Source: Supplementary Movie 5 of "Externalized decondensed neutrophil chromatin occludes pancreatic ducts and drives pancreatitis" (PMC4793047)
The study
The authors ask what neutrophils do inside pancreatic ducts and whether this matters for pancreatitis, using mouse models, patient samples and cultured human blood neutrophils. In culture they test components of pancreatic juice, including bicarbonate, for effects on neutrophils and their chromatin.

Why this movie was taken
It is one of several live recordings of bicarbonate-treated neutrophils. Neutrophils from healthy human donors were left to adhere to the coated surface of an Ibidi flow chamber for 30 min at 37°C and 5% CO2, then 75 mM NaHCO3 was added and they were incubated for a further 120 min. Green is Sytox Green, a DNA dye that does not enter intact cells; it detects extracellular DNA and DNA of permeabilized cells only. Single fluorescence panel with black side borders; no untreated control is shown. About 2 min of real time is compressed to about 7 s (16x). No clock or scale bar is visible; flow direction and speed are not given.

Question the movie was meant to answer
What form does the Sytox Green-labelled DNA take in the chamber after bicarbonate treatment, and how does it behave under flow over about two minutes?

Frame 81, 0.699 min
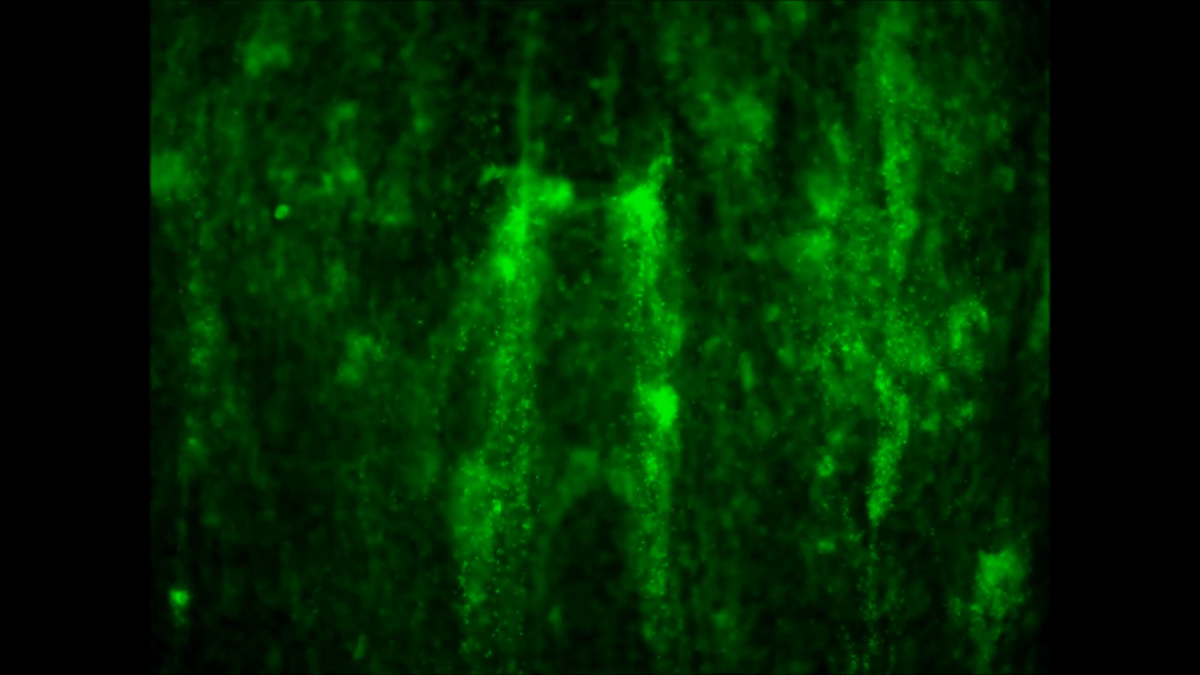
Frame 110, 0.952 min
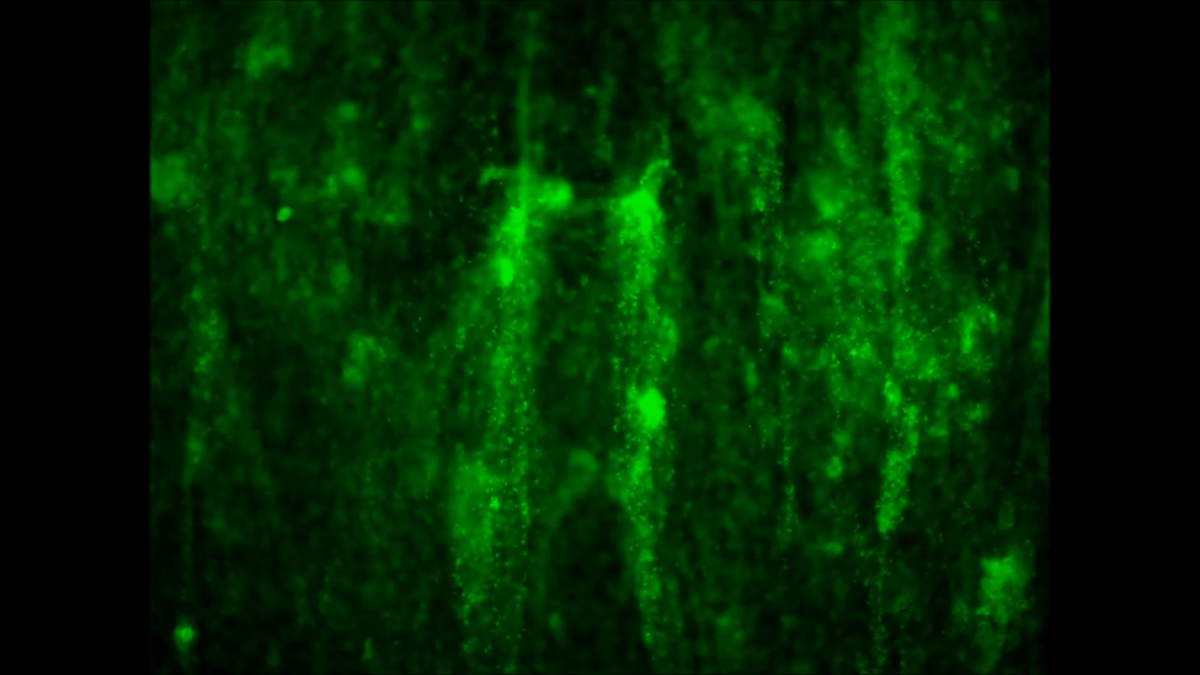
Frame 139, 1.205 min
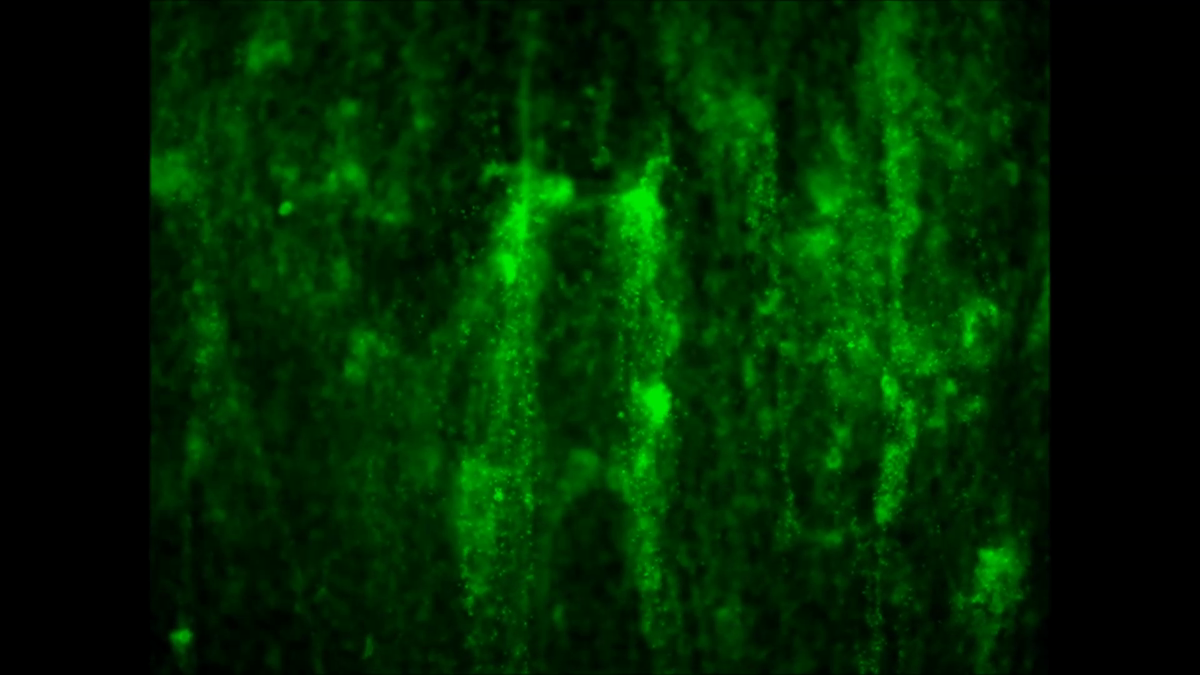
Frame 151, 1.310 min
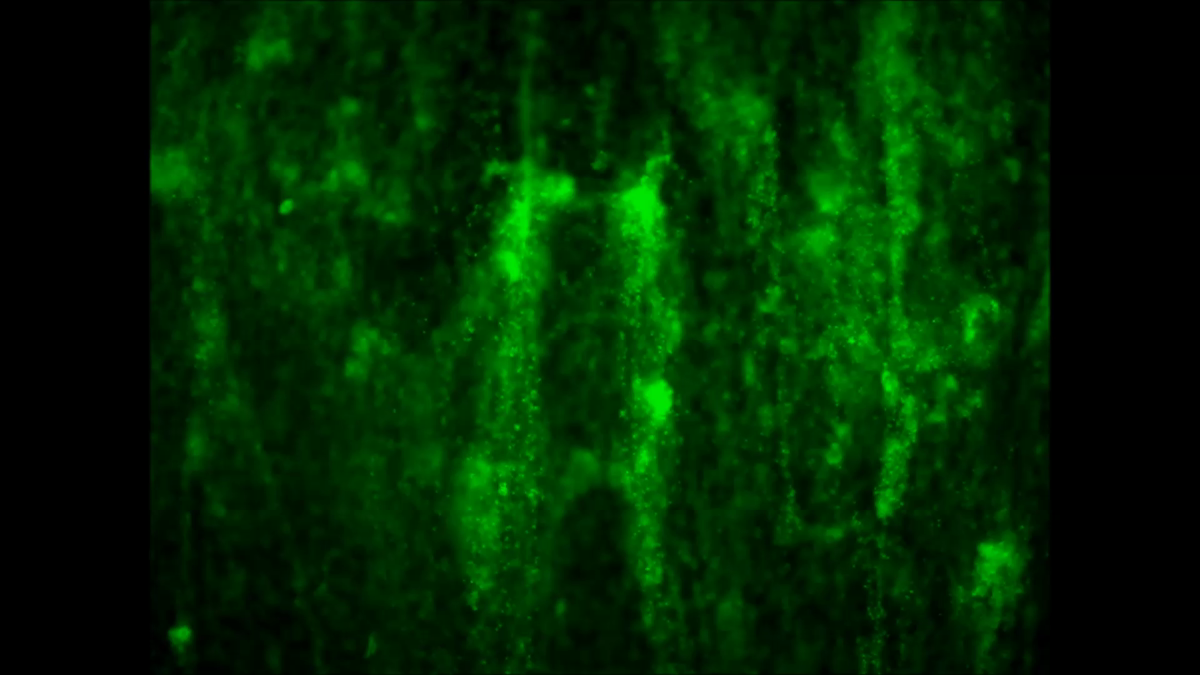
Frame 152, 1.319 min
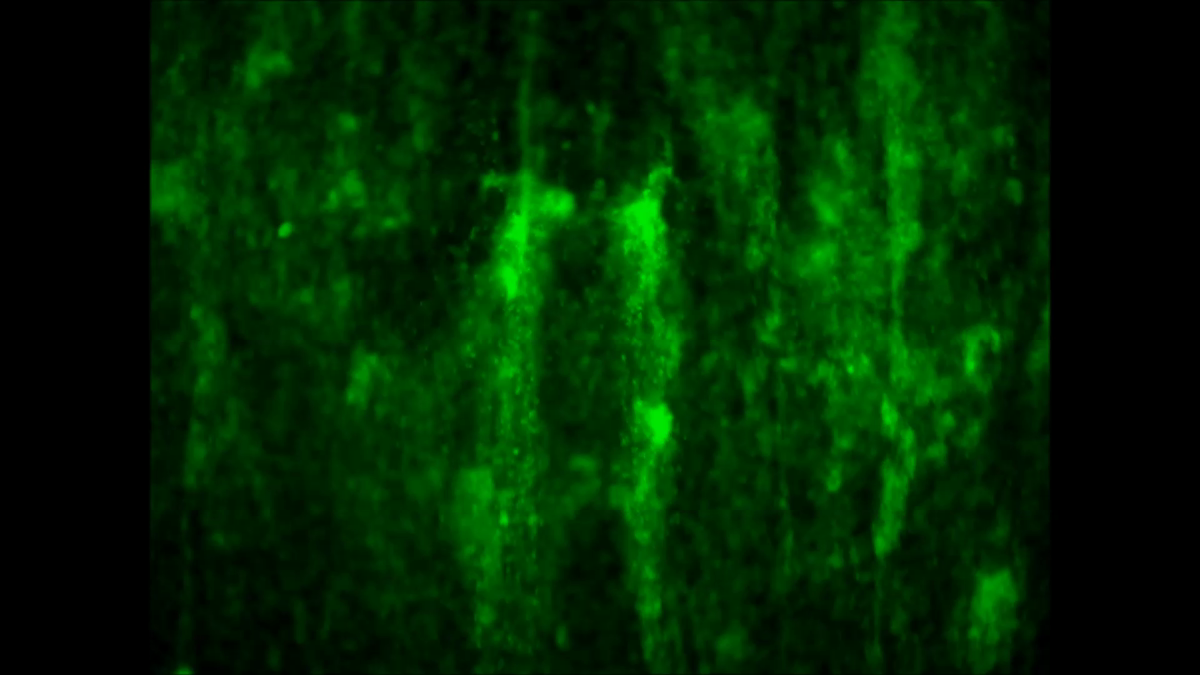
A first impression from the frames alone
A DNA strand carried in from upstream lodges and becomes mechanically part of the network. Seen: pieces rush in at about 0.70 min, a speckled thread is present by 0.74 min, its foot slows first, and it nearly stops by 0.95 min. During the third surge it is carried with its neighbours and then springs back. Inference: existing aggregates capture travelling DNA, which would let a plug grow by accretion without local release. Histone-bearing chromatin is known to be adhesive, but whether the surface or neighbouring DNA held the strand is not shown, and it may have been tethered upstream all along.

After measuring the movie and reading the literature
Drifting DNA strand lodges beside neutrophil DNA tangles
One strand of neutrophil DNA drifts in with the flow, brakes foot-first while debris elsewhere keeps passing, and stays among older DNA tangles; the authors' caption already says that tangles catch free threads, and what holds this one is not shown.

Extracellular chromatin from neutrophils can clog ducts. The question is whether a clump can grow by catching DNA that drifts past. Two things limit the answer. There is no bare-surface control, and the one substitute that could be tried went the wrong way: the foot of the strand came to rest over dim background, not over dense DNA.

The event itself is real, for one strand of one followed. Nothing occupies the gap between the second band and the ragged mass until frame 81. Two bright pieces then enter at the top, and within a few frames a thread nearly 490 pixels long lies across the field. The added fluorescence rises in a step and then holds, so the DNA is carried in and is not released on the spot.

The first reader feared an upstream tether. The rear end comes into view and settles about 120 pixels below the top edge, with no measurable DNA above it. The foot brakes first and the rest closes up behind, the opposite of what an upstream anchor would do. A fibre too thin for Sytox cannot be excluded. The flow had not simply stopped, since defocused debris elsewhere still passed at about 105 pixels per frame, though its height above the floor is unknown.

In the third surge the foot moved 55 pixels, the adjoining filament 41 and the tail of the mass 52, and the foot then returned. The upper strand moved 31-39 pixels beside DNA that moved about 20. Afterwards the strand lay some 13 pixels further downstream relative to the filament and left cluster, and the mass tail recoiled far more than the foot did. The strand is retained and moves with its surroundings, but loosely above. Whether DNA, dim unseen material or the floor holds it is open. Adhesion through histones and plug growth were not tested.

Three of five other candidates in this movie also brake, over bright to middling background; the other two could not be followed. None of the four other movies is a perfused field, so they cannot test this.

The source paper already makes the claim. Its caption for this movie says free DNA threads are captured by immobilized aggregates, increasing their size, in three experiments. Figures 3-5 and Supplementary Figures 8 and 9 do not plot it. The nearest outside paper opened shows that surface-bound NETs slow flow. What is left is kinematic detail from one strand.

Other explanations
(1) Held mainly by the coated floor, or by cells or DNA too dim to see, ~0.45. For: foot stops over dim background, upper strand slips relative to neighbours. Against: a faint filament joins the foot region to the mass tail in images and the foot shares the surge; a strand stuck to rigid floor would not move 55 px.
(2) Existing upstream tether swung into view, ~0.05. For: a fibre below Sytox detection cannot be excluded. Against: rear end visible with no excess above it; foot brakes first and the strand shortens from behind.
(3) Stopped because the flow stopped, ~0.06. For: surges are pulsatile and tracer height is unknown. Against: objects pass at f92-93, f107-108 and f139-140.
(4) Unattached strand in the slow near-wall layer, fluid sloshing mimicking spring-back, ~0.1. For: near-wall fluid is not measured. Against: near-rest for ~30 frames before the surge, stretch of ~24 px, still in place after it.
(5) Stage, focus or compression artefact, ~0.01.
Rival 1 concerns the holder given retention, so figures do not sum to one with the others.

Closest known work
PMC4793047 (opened; source and nearest): same movie and same claim that immobilized aggregates capture free DNA threads. It lacks trajectories, surge response and a bare-surface control in what was read; left as new are only kinematic details of one strand.
PMC9800590 (opened, passages): surface-immobilized NETs slow flow in Ibidi channels and immobilization matters for clot-like structures; passages read do not track capture of free strands by aggregates.
PMC8466545 (opened, passages): occlusion review calling aggNETs 'large and sticky'; no strand capture event in passages read.
PMC7367192 (opened, passages): DNA-vWF conglomerates under shear, absent without vWF; different adhesive.

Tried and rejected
Large-patch matching from f150 gave false matches mid-strand; sequential tracking replaced it. Automatic tracer linking gave implausible repeats; isolated objects were used instead. The small-patch tracker lost features in the surge, and 2 of 5 extra braking candidates were not followed. Bright-versus-dim capture counts were not calculated: too few tracked stops and no total of passers. No micrometre speeds: no scale bar. Foot position in a check merges with the adjacent filament after ~f95, so braking is taken from checks.

